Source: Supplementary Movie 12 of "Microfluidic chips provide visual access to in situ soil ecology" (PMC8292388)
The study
The authors place transparent silicone (PDMS)-on-glass chips, about 7 µm high inside, in contact with natural soil, in the field or in the laboratory, and watch soil fungi, bacteria, protists, minerals and soil solution in the artificial pores.

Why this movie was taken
It is an image sequence of one diamond-shaped widening (140 µm wide, joined to 10 µm wide channels) in a chip left air-filled at the start and incubated with lawn soil in the laboratory. Bright-field, single panel, no stain or fluorescent marker; the organisms are a natural mixed community. The printed label reads "Microbial succession, Air"; the clock is in days, 8d to 41d in the usable frames. The black bar's length is not printed. The text points to experiment 3, in which the soil was watered weekly, given extra water before day 28, then left to dry from day 29 to 36; the supplement's numbering disagrees, so experiment 2 (weekly watering) is possible.

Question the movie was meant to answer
How do the contents of one initially air-filled pore, including liquid, air and any organisms, change over the weeks of contact with soil?

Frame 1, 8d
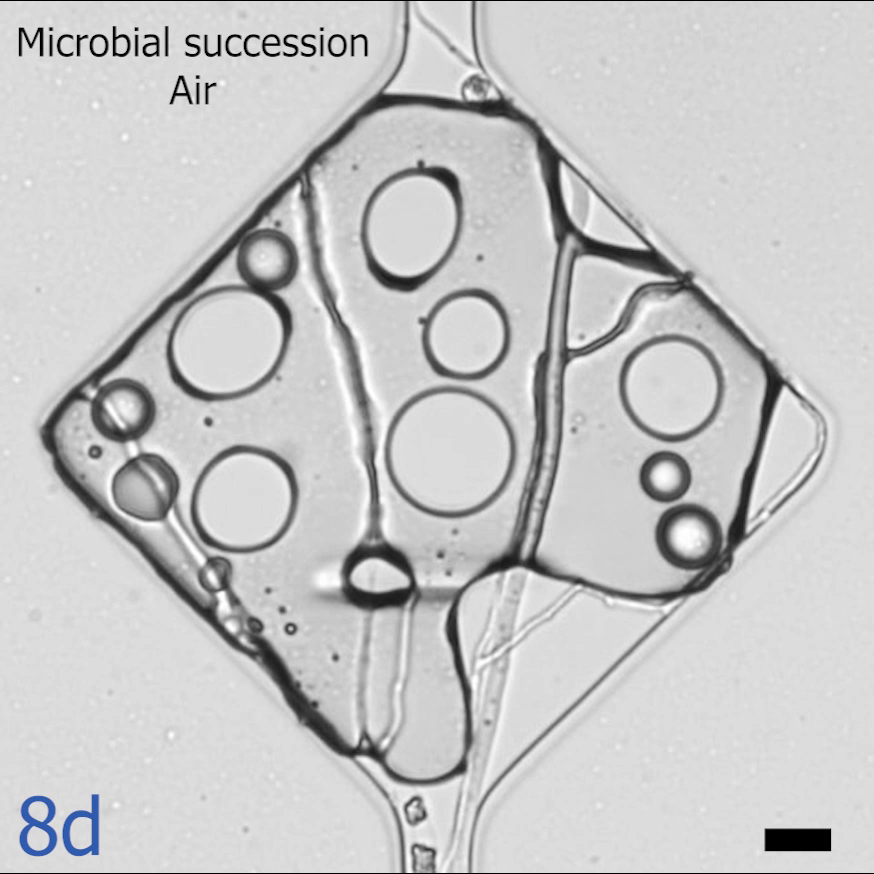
This pore is a miniature soil habitat in which gas, water films and filamentous fungi share a space about 7 µm high. Fungi extend at their hyphal tips and can cross air gaps, drawing on water and nutrients behind the tip. Most bacteria and protists need liquid to move, so water distribution decides who can enter. The series asks how this initially air-filled pore changes over weeks beside soil.

At day 8 fungi have already colonised it, while air still occupies most of the chamber. A hypha roughly 3–4 µm thick runs from the lower channel to the upper right wall and gives off side branches; thinner hyphae cross the left half. They stand out sharply in air but fade in the lower right corner, where liquid nearly matches their refractive index. Dark menisci bound this liquid, which also fills the right corner and the channel mouths, and pools where hyphae meet walls.

The wide, pale discs are probably water columns spanning floor to ceiling, and the smaller, dark-rimmed ones droplets. Some are strung along the left hypha, so condensation, wicking or hyphal exudation could all contribute. A rounded body at the upper entrance may be a spore or cyst. No bacterial or protist population is identifiable yet.

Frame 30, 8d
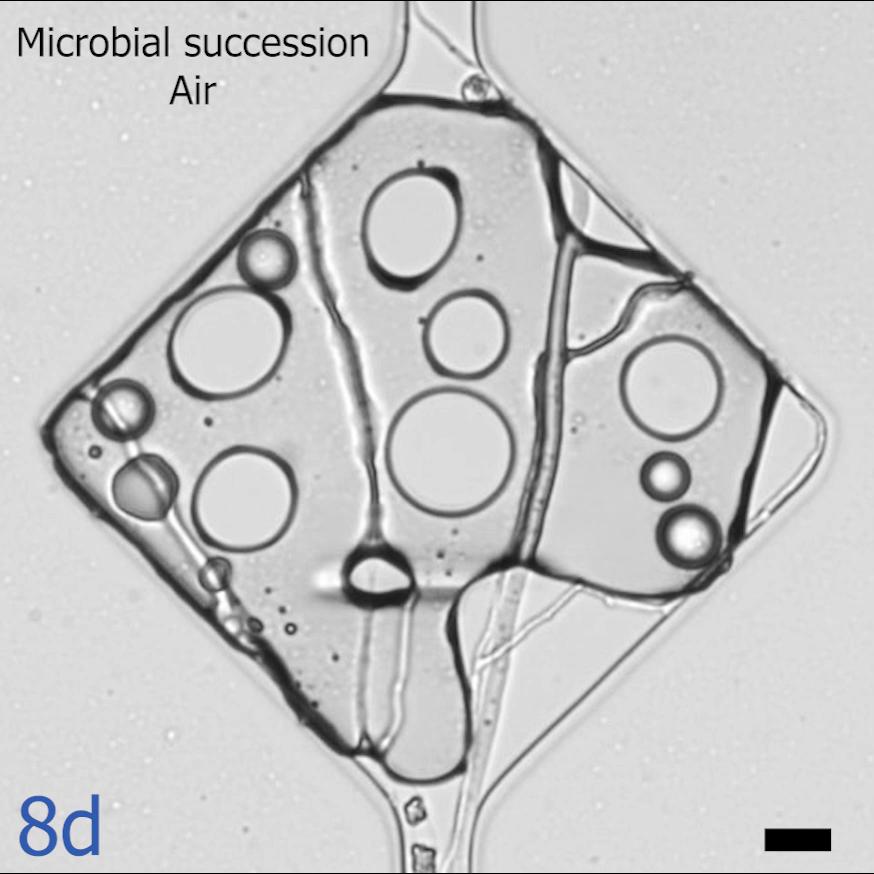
The pore shows no biological or hydraulic change here: no hyphal tip has advanced, no branch has been added, and every meniscus and droplet keeps its outline. The clock stays at day 8 and this appears to be the same recorded image held on screen, so the stillness says nothing about whether the fungi are growing or dormant, or whether the liquid is stable. The absence of movement likewise cannot rule out motile bacteria or protists in the liquid corners.

Day 8 therefore remains a single starting point: fungal hyphae already span a mostly air-filled chamber, and liquid is confined to corners, channel mouths, droplets and hyphal surfaces. Growth, wetting or drying can only be judged when the next dated image appears.

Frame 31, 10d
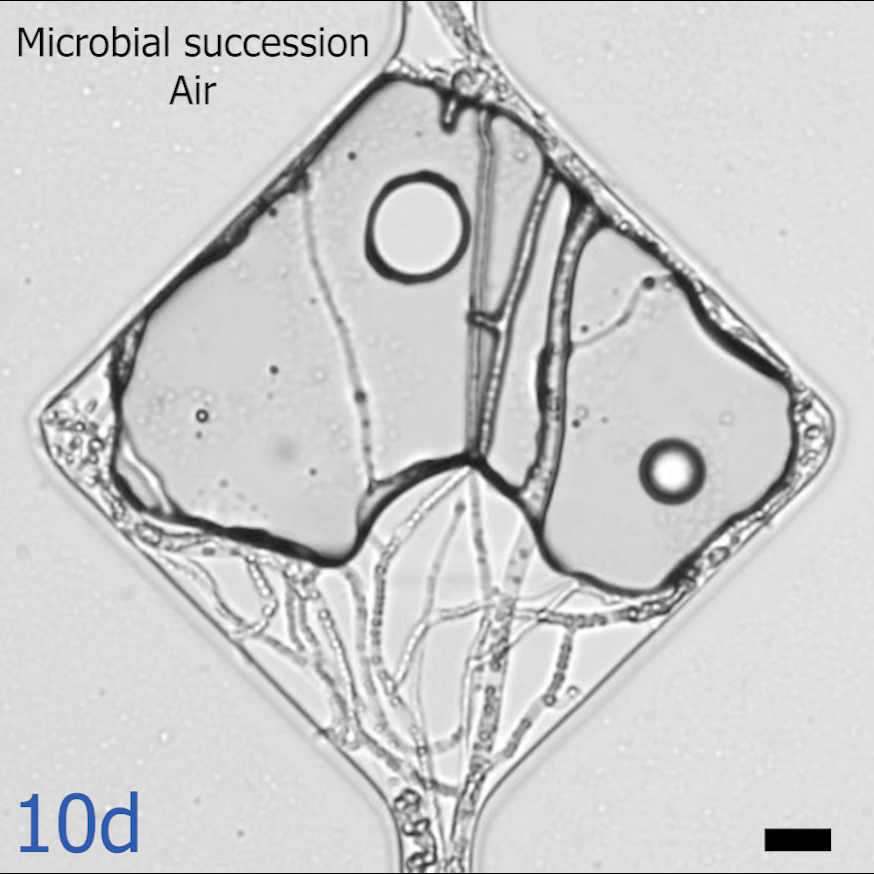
Fungi have turned the pore from a sparsely crossed air space into a branching network in two days, while liquid has advanced around them. Many new hyphae fan out from the lower channel and line the walls, so growth was probably fed by mycelium in the soil behind. Two new hyphae also cross the air, joined by a short bridge that may be a hyphal fusion or just a touching branch.

Liquid now fills the lower part of the chamber and more of its edges. The meniscus rises to peaks where hyphae cross it, so their surfaces are pinning or drawing up water. Most isolated droplets are gone, through merging or evaporation. The older left hypha looks thinner and fainter, having perhaps lost its water film or its cytoplasm.

Beaded contents in many hyphae suggest vacuoles or lipid bodies. Small bodies crowd the wet left corner; bacteria, yeasts or spores are possible, but none shows identifiable features.

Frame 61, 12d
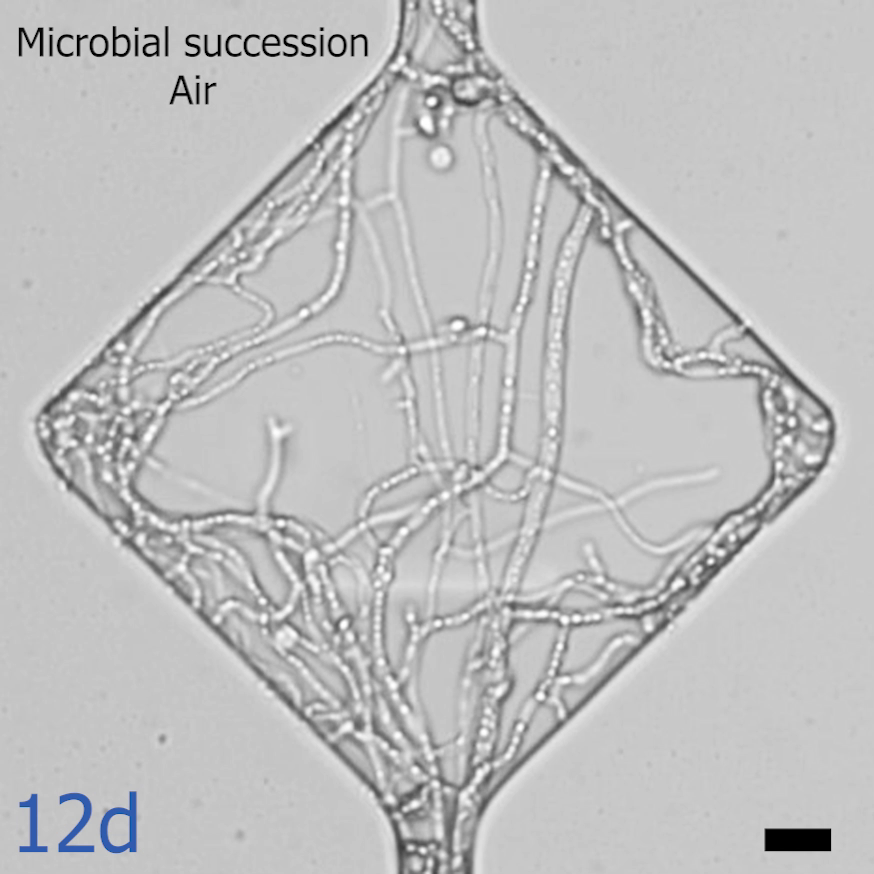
Liquid has flooded the pore within two days, turning an air-filled refuge into a continuous water habitat. The menisci and both round water bodies are gone, and every hypha now has the soft outline of a cell in liquid. Watering, capillary flow and wicking along hyphae probably all contributed; the filling itself was not recorded.

The fungi kept growing. New hyphae cross the centre and left half, and free or forked ends suggest tips still exploring. Hyphal bundles still trace stretches of the former air–liquid boundary beside the lower left wall and right corner, so mycelium probably grew along wet edges before flooding. The short bridge now appears continuous with a long hypha running left, which favours a branch over a simple fusion, though fusion remains possible.

Loss has begun too. Two fine hyphae that crossed the air on day 8, the left strand and the thick hypha's upper side branch, are now at most faint traces. Both had already thinned by day 10, so they may have emptied before the water reached them, or been torn or carried off by it.

The thick hypha, without its water collar, shows granular contents, probably vacuoles or lipid. Flooding opens the pore to swimming bacteria and protists, but none is identifiable; the round bodies near the upper entrance could be spores or yeasts.

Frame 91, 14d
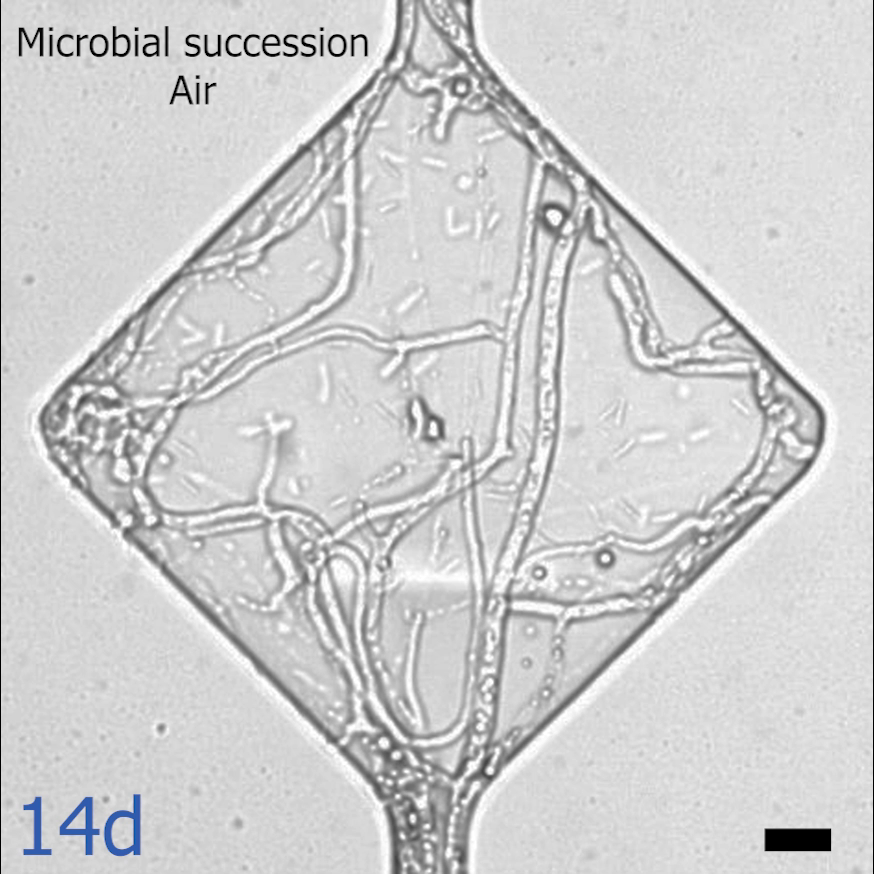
Bacteria have colonised the flooded pore within two days, while much of the fungal network has broken down. Scattered rods, roughly 2–6 µm long, now lie through most of the former open space, where none was visible on day 12. The water filling probably let them swim or drift in and then divide; a single image cannot show whether they are motile or attached.

Many thin hyphae have vanished, including the central strands and the long free tip toward the right corner. Others, such as the side branch near the lower right wall, survive as broken rows of beads. This favours lysis over a focus change alone. Fungal autolysis, bacterial enzymes or unseen grazers could each contribute, and leaked contents may feed the rods.

Thicker hyphae persist, many smoother and less beaded, perhaps emptied or with rearranged vacuoles. The smooth hypha looping above the lower channel is a survivor rather than new growth: its curve was in place by day 10, and its blunt mid-pore end marks where the upper stretch has been lost. Some growth may continue, because a smooth branch now joins the thick hypha to the right wall along a path partly empty on day 12, though a displaced strand is possible. The new dark-rimmed bodies could be spores, cysts, lipid droplets or minerals.

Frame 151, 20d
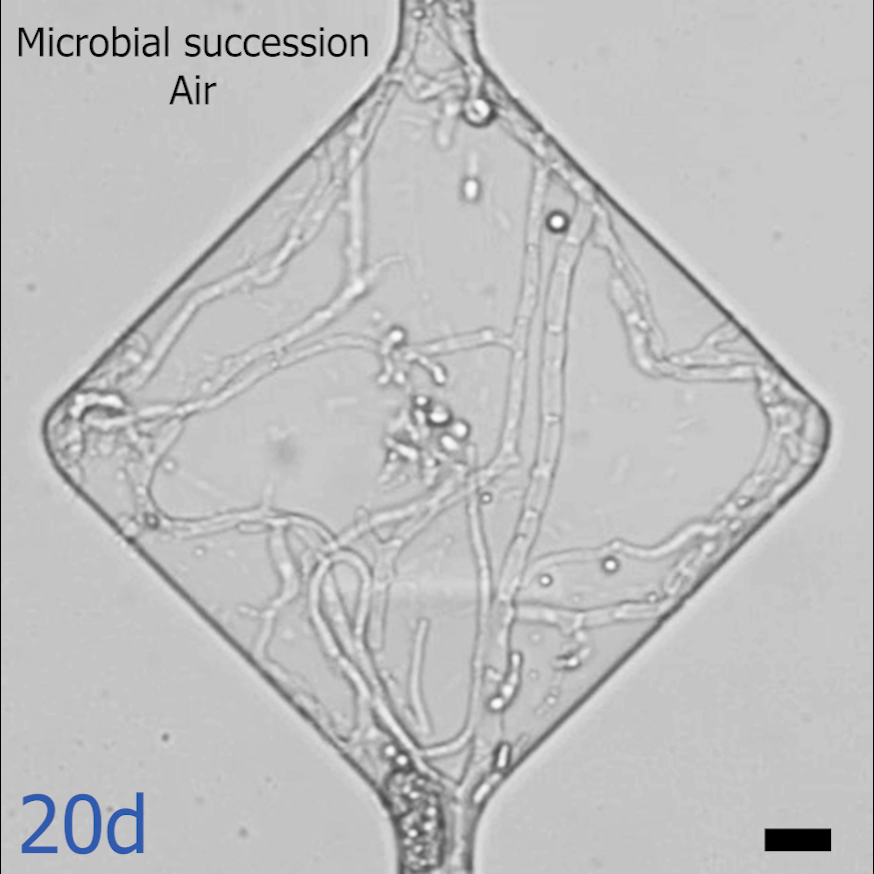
The pore's open-water bacterial bloom has collapsed, and the older mycelium looks largely emptied. Rods are fewer by day 18 and only a few faint ones remain by day 20. Protist grazing, lysis after leaked nutrients ran out, or dispersal could explain this, though no grazer can be identified and lower contrast may hide some cells.

The thick hypha has lost its granules, exposing regularly spaced septa along a pale tube. This supports the earlier suspicion of emptying: the fungus has probably withdrawn or digested its cytoplasm, leaving decay-resistant walls. The forked branch in the left half has shrunk to a stub.

New material builds up amid this decline. A dense granular mass, perhaps packed cells or soil particles, occupies about half the width of the lower channel from day 18 and narrows that route. The paired central bodies became a larger refractile cluster by day 18, then a looser clump of rounded and finger-like lobes. Similar lobes flank the base of the thick hypha from day 18, and by day 20 also sit on the hypha above the clump and on the beaded side branch. Short fungal branches or yeast-like cells feeding on remains are plausible. The lobed, changing outline would also fit amoebae, and bacterial aggregates or mineral deposits remain possible.

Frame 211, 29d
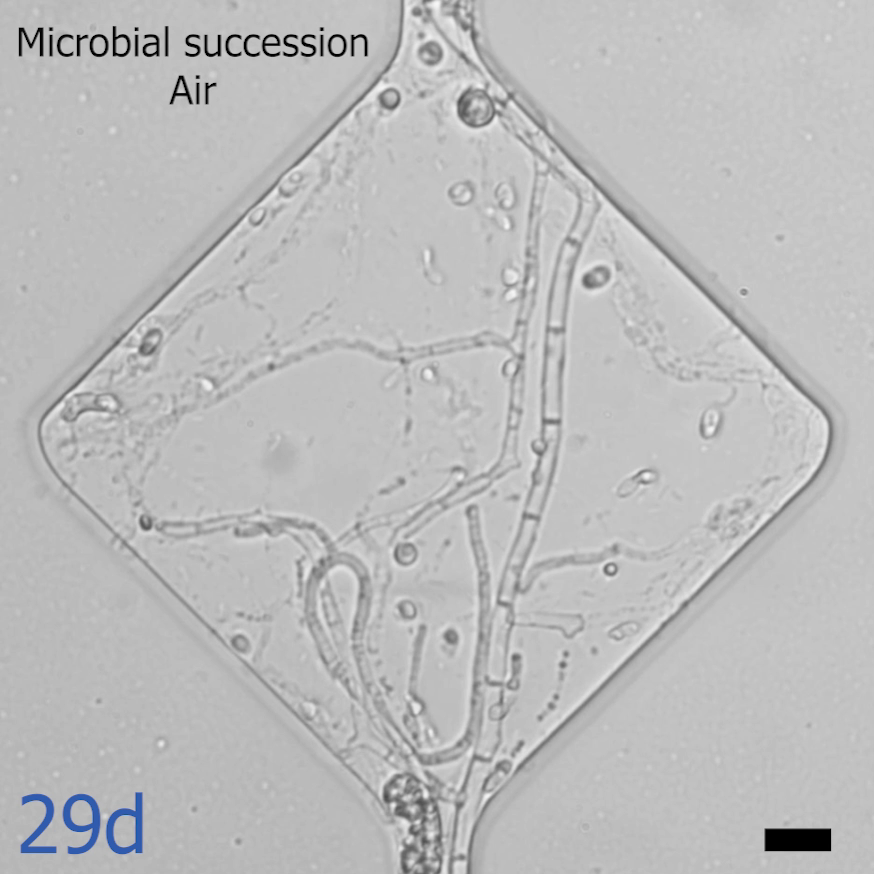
Decomposition now dominates the pore: between days 20 and 28 the wall-lining hyphae broke down to faint outlines and granules. The lower of the two right-hand side branches, which had reached the wall, is a short stub, and the hypha that led to the central clump now ends bluntly below it, about 10 µm shorter. Thick septate hyphae persist, probably because their walls resist enzymes longer; a focus shift partly explains their darker septa.

A new community of rounded and oval bodies, roughly 3–6 µm, occupies the still-flooded pore by day 28. Small bacterivorous flagellates and their cysts are plausible; yeasts or spores remain possible. Most keep the same places to day 29, paired bodies included, so most were resting or attached rather than swimming. A few vanish, shift by a micrometre or two, or appear elsewhere, including against the thick hypha, so some probably swim, drift or settle. If they are protists, grazing becomes a likelier cause of the earlier bacterial decline.

The central clump has gone, which argues against stable mineral. It may have been eaten, dispersed into separate cells, moved away if it was itself alive, or been flushed out by extra watering.

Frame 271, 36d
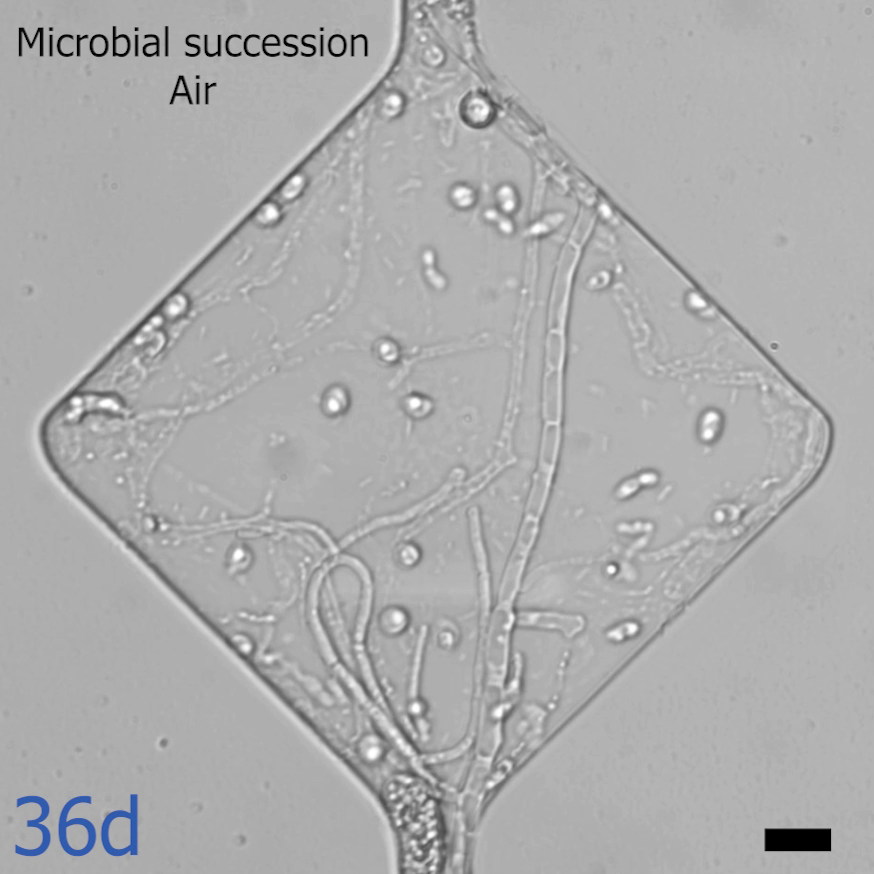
The rounded-body community stays largely put and grows in number. Most bodies present on day 29, including the group near the upper entrance and several in the right half, still sit in almost the same places a week later, as they already had from day 28 to 29. New ones appeared along the upper left wall and mid-pore, some by day 32 and still there on day 36. That favours dormant cysts, spores or attached cells over active swimmers. Several paired bodies stayed paired, so rapid budding or division is unlikely in those. A few shifted or vanished, including a pair beside the upper hyphae by day 32, so some swimming, drift or lysis continues.

If the soil was drying, falling water or food may have triggered encystment in some, but bodies were already stationary on day 28, and the pore shows no meniscus and still holds liquid.

Further hyphal decay cannot be judged this week. The upper right side branch, clear on day 32, is barely traceable, but wall-lining remains look clearer than before and the short stub is still sharp, which points to a different focal plane. The same shift accounts for the bodies' brightness and the pale septa. Faint rods suggest bacteria remain, but not clearly a new bloom.

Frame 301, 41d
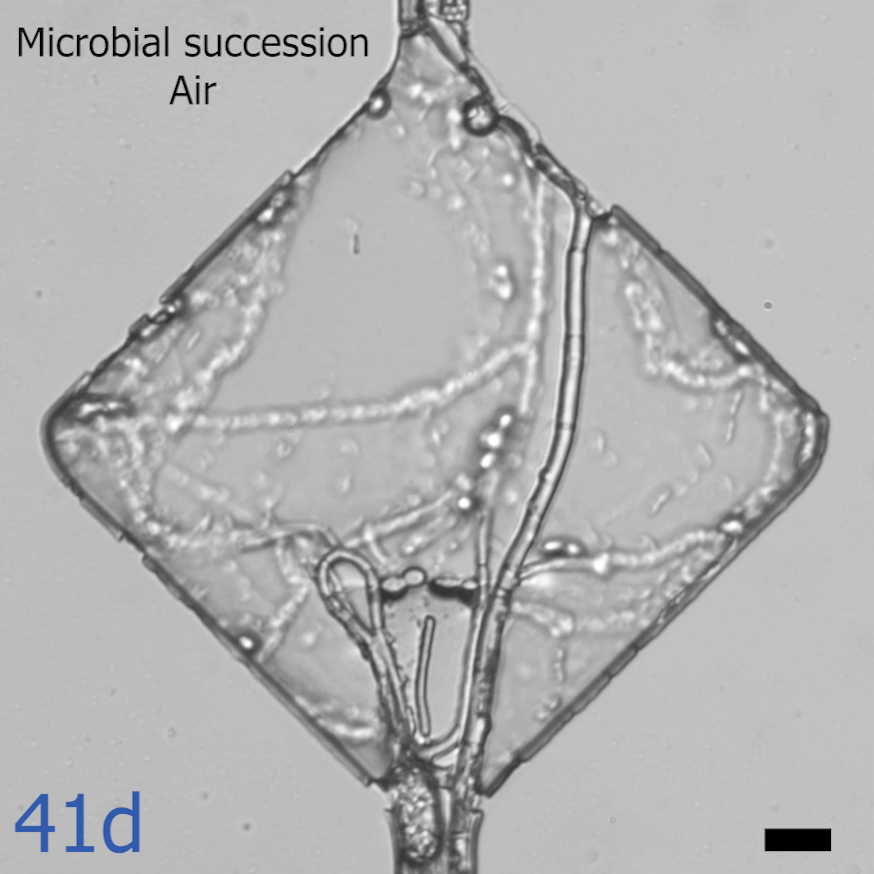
Gas has re-entered the pore within five days, and the retreating water has rearranged much of what decomposition left behind. The hyphal stump above the lower channel has the crisp outline of a wall in air. The thick hypha shows a similarly dark outline along its whole length, and the chamber walls have broad, stepped dark edges again, so gas probably occupies most of the pore. Water likely remains as films around debris and as the dark-edged strip between the loop and the thick hypha, where hyphae and a faint chip mark could pin it. Drying soil would pull water out by capillary suction.

Weak, decayed hyphae and granules now lie in smooth arcs around cleared spaces, as if moving menisci swept them together; the long cross-strand in the left half lies roughly 9 µm from its former line. The thick hypha and loop nearly held their course; their rigid walls, perhaps partly gas-filled, probably resisted these forces.

Most rounded bodies in the open pore have left their places, so resting there did not mean firm attachment. They may have been swept away, burst or excysted; a few bright ones line up beside the thick hypha. The large body at the upper entrance and several against the walls remain near their earlier positions, where corners hold water and give shelter. Survival cannot be judged.

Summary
The pore works as a small soil habitat in which water sets access, fungi supply structure and biomass, and smaller organisms follow. At day 8 hyphae already crossed a mostly air-filled chamber. By day 10 they had branched into a network while liquid rose around them, and by day 12 liquid filled the pore and two of the oldest fine hyphae were nearly gone. Rod-shaped bacteria were scattered through it by day 14, as many more thin hyphae vanished or broke into beads, so fungal remains may have fed them. Rods were sparse by day 20, the thick hypha appeared emptied, with septa showing, and a granular mass had narrowed the lower channel. Wall-lining hyphae had decayed by day 28, when rounded bodies, possibly flagellates, cysts, yeasts or spores, occupied the water. Most kept their places from day 28 to 36 while others were added, which suggests resting or attached cells. By day 41 gas had re-entered, hyphal debris lay in arcs, probably swept by menisci, and most bodies in the open pore had left their places, while several at the walls remained. The thick hypha still stood.

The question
The movie answers this partly. The liquid sequence is clear: mostly air on day 8, partial wetting on day 10, full flooding on the dates imaged from day 12 to 36, and gas again by day 41, probably through most of the pore. The biological order in this pore is also fairly clear: hyphae first (days 8–12), rods (day 14), then hyphal decay and rounded bodies (days 28–36). Identities, viability and causes are not resolved. Images days apart cannot show swimming, feeding or the flooding itself, and focus changes alter which structures are visible. The imaging dates match the paper's other experiment 3 air pores, not its water and malt series, so the drying schedule probably applies. Two such pores also filled with liquid and had dark, dry-looking walls on day 41, which favours a chip-wide cause for the drying. Their biology differed: one held hyphae, rods and rounded bodies together on day 14, the other mainly nematodes from day 28. No general succession follows.

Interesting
1. Hyphae may steer water. Menisci peaked at hyphae on day 10, and hyphae bordered the water strip on day 41. I am fairly confident of pinning on day 10, but not of wicking; a faint chip mark at the later strip could also pin it. Test: image wetting and drying by time-lapse in pores with and without hyphae.

2. Hyphae decay selectively. Thin hyphae were lost from day 12, whereas the thick septate one nearly kept its course to day 41. Tougher walls, or a different species or age, could explain this; in forest soil, melanin-rich fungal remains lost less mass than melanin-poor ones (PMC10469842). I am confident of the persistence, not its cause, and cannot say whether the hypha is alive. Test: viability and chitin stains, Raman analysis of walls for melanin, and sequencing of isolated hyphae.

3. Rods declined before rounded bodies became common here, which could reflect grazing followed by encystment. In a sibling pore the rounded bodies were already present beside the rods on day 14, and rods were fewer by day 18, which fits grazing but shows the order is not fixed. My confidence is low, because no feeding was seen and nutrient exhaustion fits too. Test: high-speed video, fluorescent bacterial prey, protist 18S sequencing, and rewetting to see whether the bodies excyst.

